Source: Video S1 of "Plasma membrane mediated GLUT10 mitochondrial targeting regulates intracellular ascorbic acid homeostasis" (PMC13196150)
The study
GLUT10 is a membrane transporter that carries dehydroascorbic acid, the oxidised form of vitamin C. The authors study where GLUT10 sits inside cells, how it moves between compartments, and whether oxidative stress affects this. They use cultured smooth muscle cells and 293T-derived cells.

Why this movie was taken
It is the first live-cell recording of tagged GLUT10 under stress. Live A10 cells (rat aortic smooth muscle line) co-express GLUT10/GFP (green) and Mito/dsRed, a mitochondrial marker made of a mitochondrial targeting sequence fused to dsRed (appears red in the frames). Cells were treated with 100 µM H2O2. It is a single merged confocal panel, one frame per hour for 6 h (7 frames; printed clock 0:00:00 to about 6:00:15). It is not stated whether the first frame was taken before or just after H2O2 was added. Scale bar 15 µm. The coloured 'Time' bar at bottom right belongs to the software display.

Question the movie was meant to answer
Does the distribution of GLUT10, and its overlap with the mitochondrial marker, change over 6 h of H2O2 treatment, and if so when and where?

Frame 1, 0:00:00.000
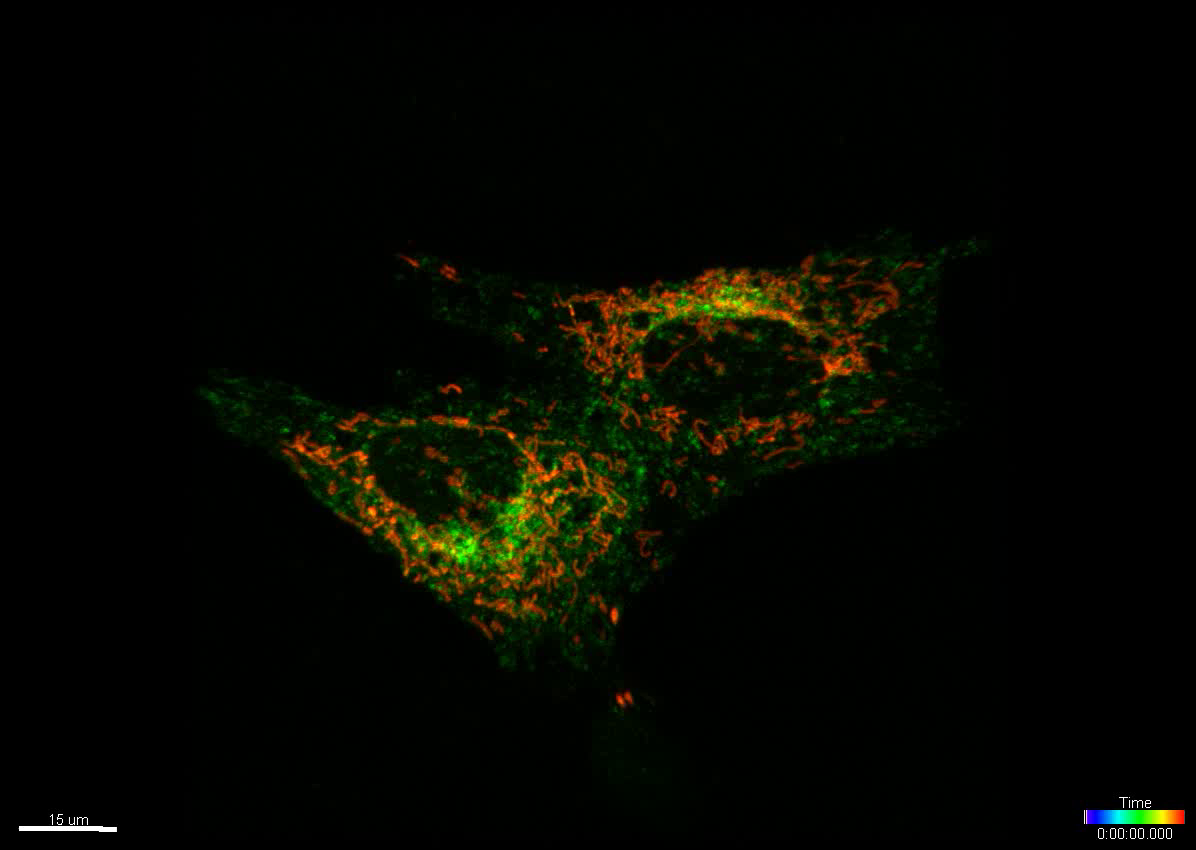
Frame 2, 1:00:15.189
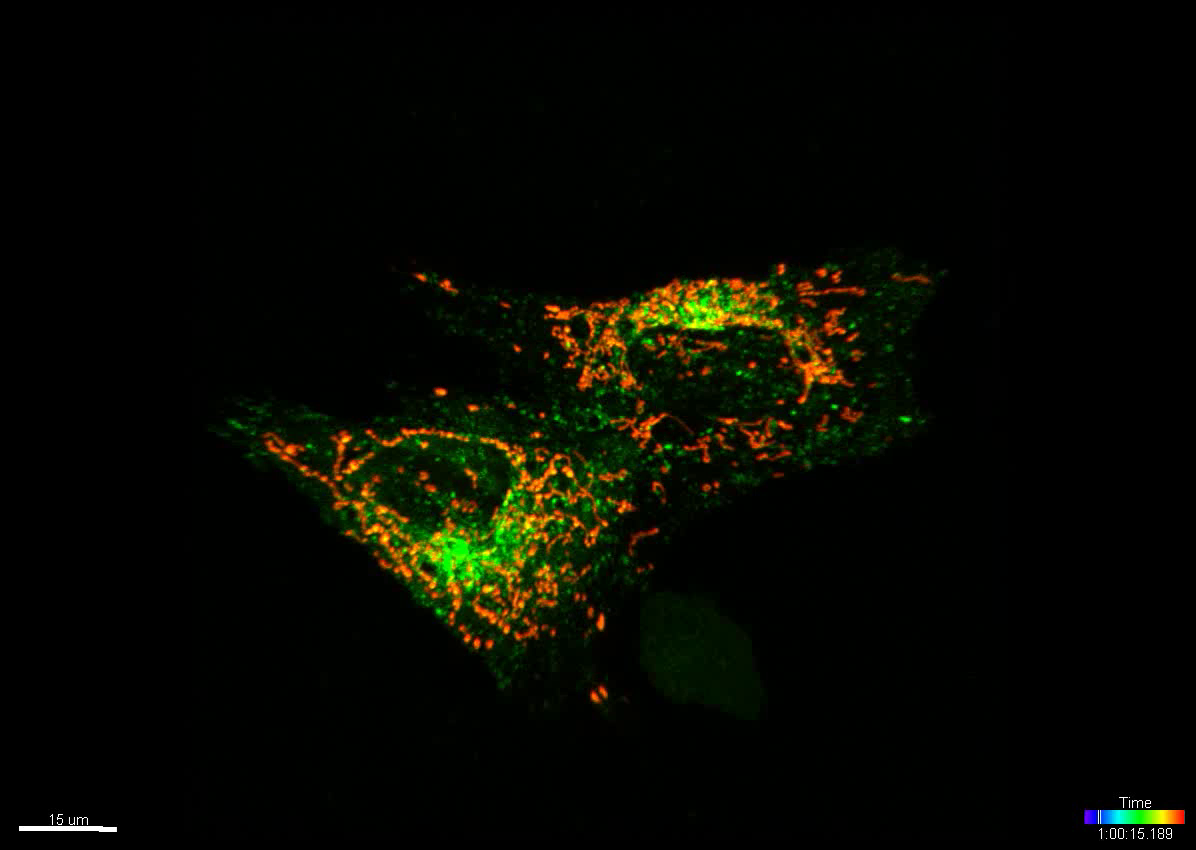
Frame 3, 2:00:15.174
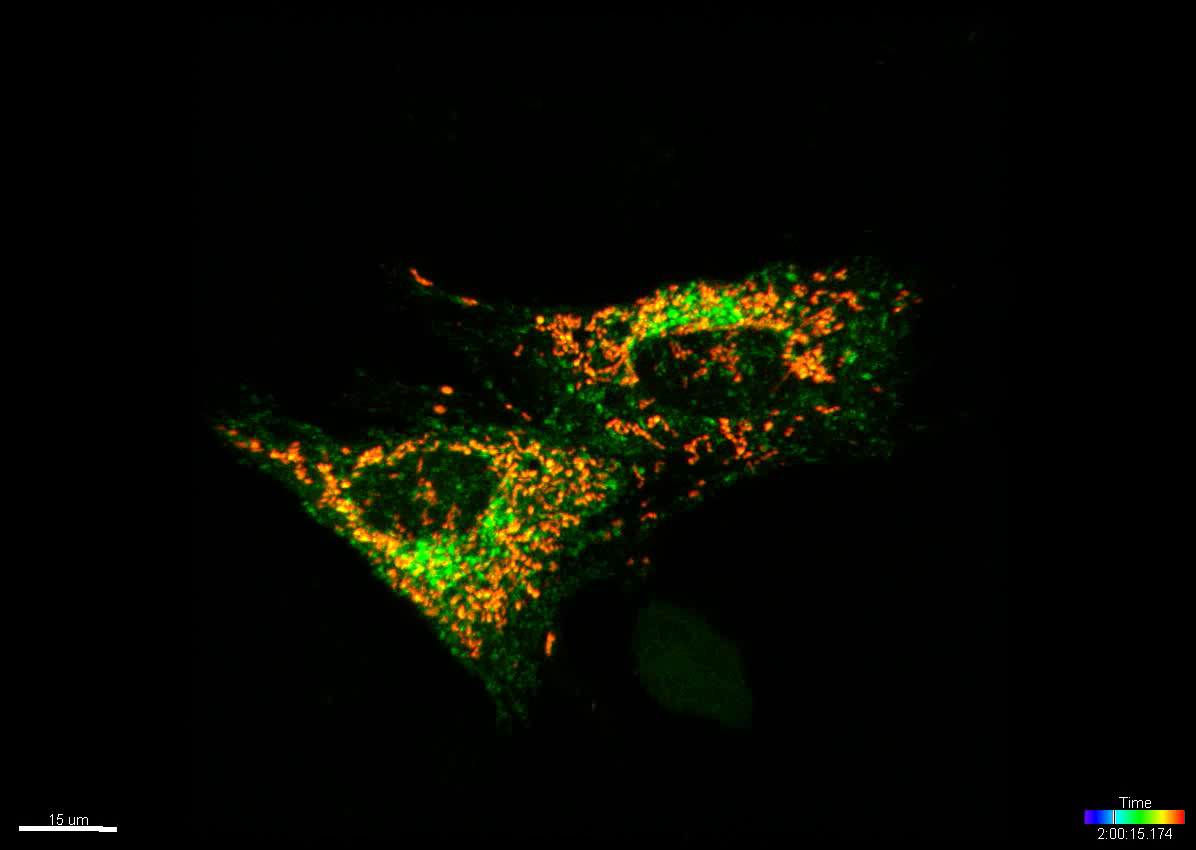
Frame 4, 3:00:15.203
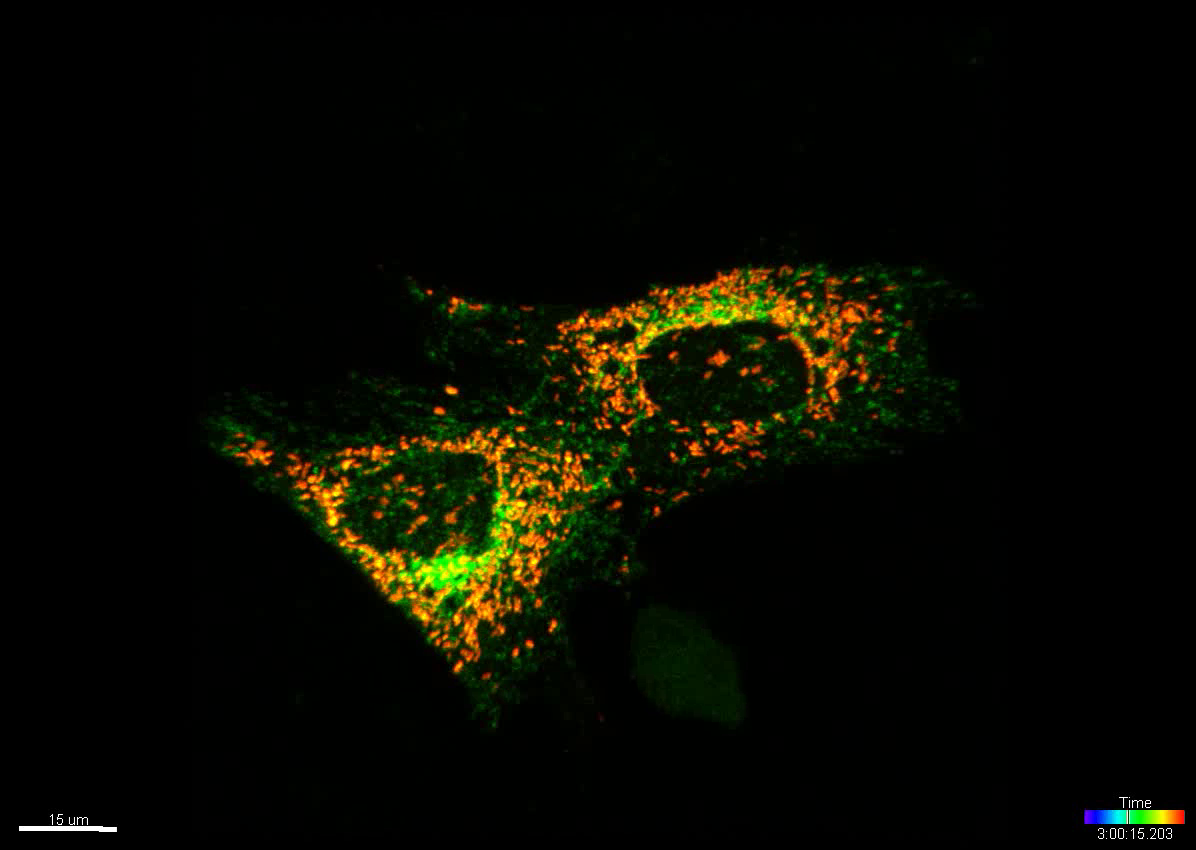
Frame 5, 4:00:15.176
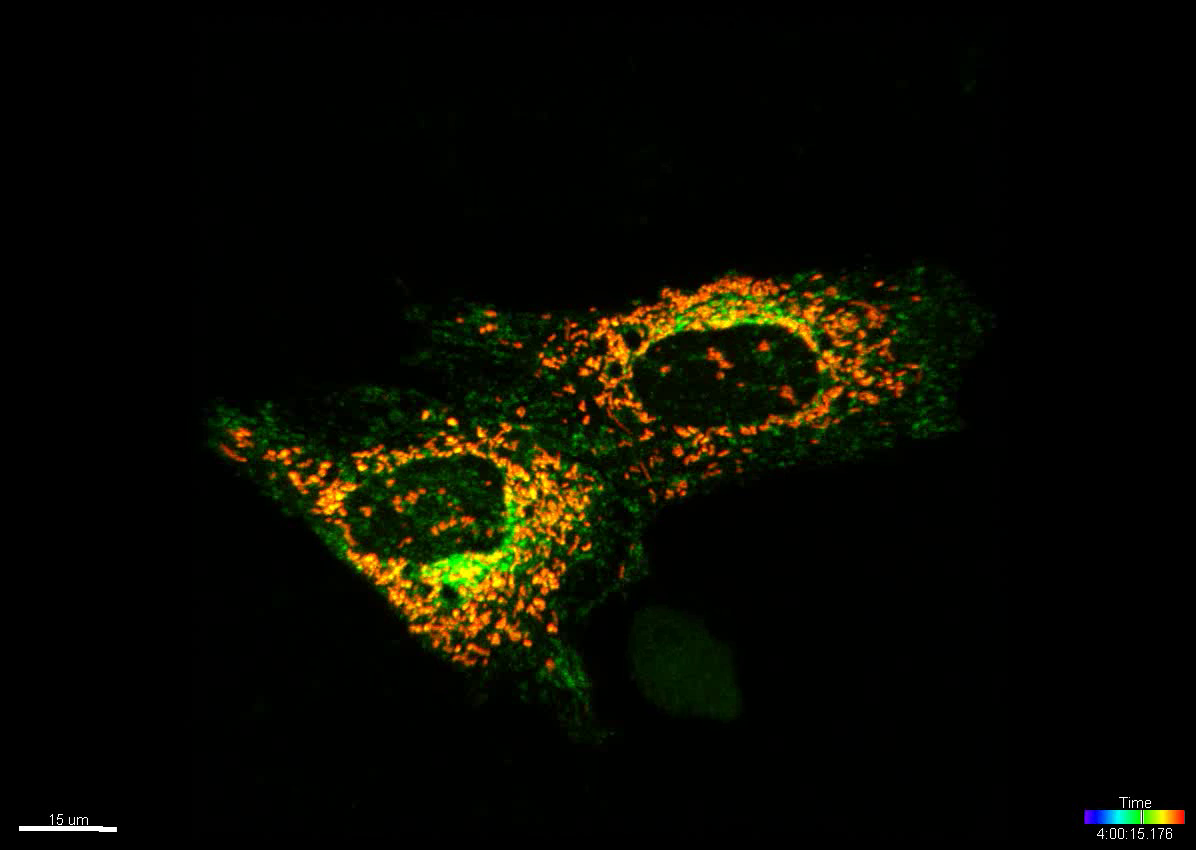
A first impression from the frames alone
GLUT10 concentrates in the juxtanuclear patch before it loosens and the fragmented mitochondria stand out for GLUT10. Seen: the patches intensify at 1 h, become less dominant at 2 h as GLUT10 brightens across the cells, and by 3 h mitochondria stand out more against the cytoplasm beside them. The lower patch then recovers while the upper one thins. Inference: a stress-induced pulse through a Golgi-like or endosomal station could feed vesicles or ER contacts near mitochondria, and fragmentation may expose more contact surface. The later overlap comes mostly from falling signal between mitochondria, so retention or crowding is also possible.

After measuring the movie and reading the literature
GLUT10 patch brightening does not clearly precede mitochondrial overlap
In two peroxide-treated cells a vitamin C transporter brightens beside the nucleus, but its signal on mitochondria rises over the same hours, so the movie does not show the patch emptying into mitochondria, though it cannot exclude a flow between them.

The tests that matter most are missing: no untreated hourly movie, no second GLUT10 movie, no Golgi or endosome marker, and no raw channels. Everything below comes from two cells in one movie.

GLUT10/GFP forms a bright patch beside each nucleus. The first reader proposed that it gathers GLUT10 at 1 h, loosens at 2 h, and that fragmented mitochondria then stand out, perhaps fed by the patch.

The patch part is partly there. Both patches brighten by about 40% at 1 h, but the rest of each cell brightens by about a quarter. Relative concentration rises in the upper cell (4.32 to 5.06) and hardly in the lower (3.74 to 3.92), with overlapping intervals in both. Saturation caps the lower value. At 2 h contrast drops in both cells because the surroundings brighten; patch brightness does not fall. When the same fraction of red pixels is excluded each frame, the upper patch peaks at 2 h but the lower at 3 h, so a 1-2 h pulse holds in one of two cells.

The order is not supported. In the claimed window, none of six cell-intervals shows patch green falling while mitochondrial green rises; over the movie three of twelve do. One observation leans the other way: from 2 to 3 h the upper patch falls while mitochondrial contrast edges up, but green on its mitochondria does not rise. Hourly frames cannot exclude flow through the patch.

Contrast at mitochondria rises in both cells. After 2 h this is mostly falling signal between them, as the first reader said; before that, signal on mitochondria rises. How much is real is uncertain. Red objects carry green of roughly a quarter to a third of red, and red nearly doubles. The rise keeps its sign under every subtraction tried, but enrichment above neighbouring cytoplasm disappears at the strongest.

In the single GLUT1 control cell, the patch also brightens steadily and mitochondrial contrast stays near 1, while the share of GFP on the mask rises with mask coverage. Patch brightening alone is therefore not shown to be specific to GLUT10.

The paper plots a smooth overlap rise and shows, without measuring, the patch. It already proposes Golgi and endosomal stations. PMC5578206 notes that Golgi GLUT10 was not seen in A10 cells. What is left as new is only the patch timing.

Seen: parallel brightening and rising contrast in two cells. Untested: cause, compartment and flow. Parallel brightening is about 60% likely, a patch-to-mitochondria pulse about 10%. Interest is low.

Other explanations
1. Stress pulse through a Golgi or endosomal station feeding mitochondria (first reader), about 10%. For: upper-cell peak at 2 h; the paper's brefeldin, glycosylation and endocytosis data favour such stations, and it reports vesicles leaving the perinuclear region. Against: 0 of 6 intervals in the window show the exchange; lower patch is brightest at 3 h; 1 h patch/rest gain lies within overlapping intervals. Untested: no tracing or compartment marker.
2. Focus, movement or projection as main cause of the patch change, about 15%. For: bystander shift; red overlap in the lower patch swings 0.57, 0.39, 0.59, 0.78. Against: green sharpness is similar, 0.149 and 0.164 in frames 1 and 2. Not excluded without z data.
3. Colour display or bleed-through as the main source of the mitochondrial rise, about 15%. For: red nearly doubles; at 0.40 x red enrichment is below or about 1 throughout. Against: the upward trend keeps its sign in 2 of 2 cells at every correction. Display colour, bleed-through and real GFP were not separated.
4. Signal falling between mitochondria (retention or crowding): fits 2 h onward in 2 of 2 cells, not 0-2 h; included in the best explanation.

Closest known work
Nearest: PMC13196150 (opened; source). Same: these cells, overlap rise, Golgi and endosome stations proposed. Left as new: only the unreported patch timing, robust at 1-2 h in 1 of 2 cells.
PMC5578206 (opened, passages): perinuclear, ER-type GLUT10 in human fibroblasts, no mitochondrial signal; it cites earlier work placing GLUT10 in mitochondria and Golgi in smooth muscle and insulin-stimulated adipocytes, and says Golgi was seen in mouse 3T3-L1 but not rat A10 cells. Same: juxtanuclear GLUT10. Different: no stress time course; disputes mitochondrial GLUT10. It weakens calling this A10 patch Golgi. The earlier study was not found by search.
PMC10095118 (opened for word searches, no match for H2O2, oxidative, TGN, GLUT; abstract): Golgi PI4P vesicles promote mitochondrial division; no GLUT10.
PMC10887169 (abstract only): GOLPH3 in mitochondrial fission; no GLUT10. My first draft misprinted this id.

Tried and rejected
Patch size and smoothing varied: lower-cell 1 h gain 0-6% uncorrected. Gini rises at 1 h in 2 of 2 (0.323 to 0.374; 0.336 to 0.367) and stays 0.374 in the upper cell at 2 h, so no loosening by that measure. Fixed red threshold for the non-mitochondrial patch replaced by matched fractions, which moved the lower-cell peak to 3 h. Shift test: displaced correlations near 0; at 0.3 x red the true-position correlation is still small (at most 0.10 upper, 0.18 lower). Object-based mitochondrial length failed through merged objects (skeleton lengths 238-983 px); fragmentation is judged by eye. Simple bleaching does not fit, as both channels rise.

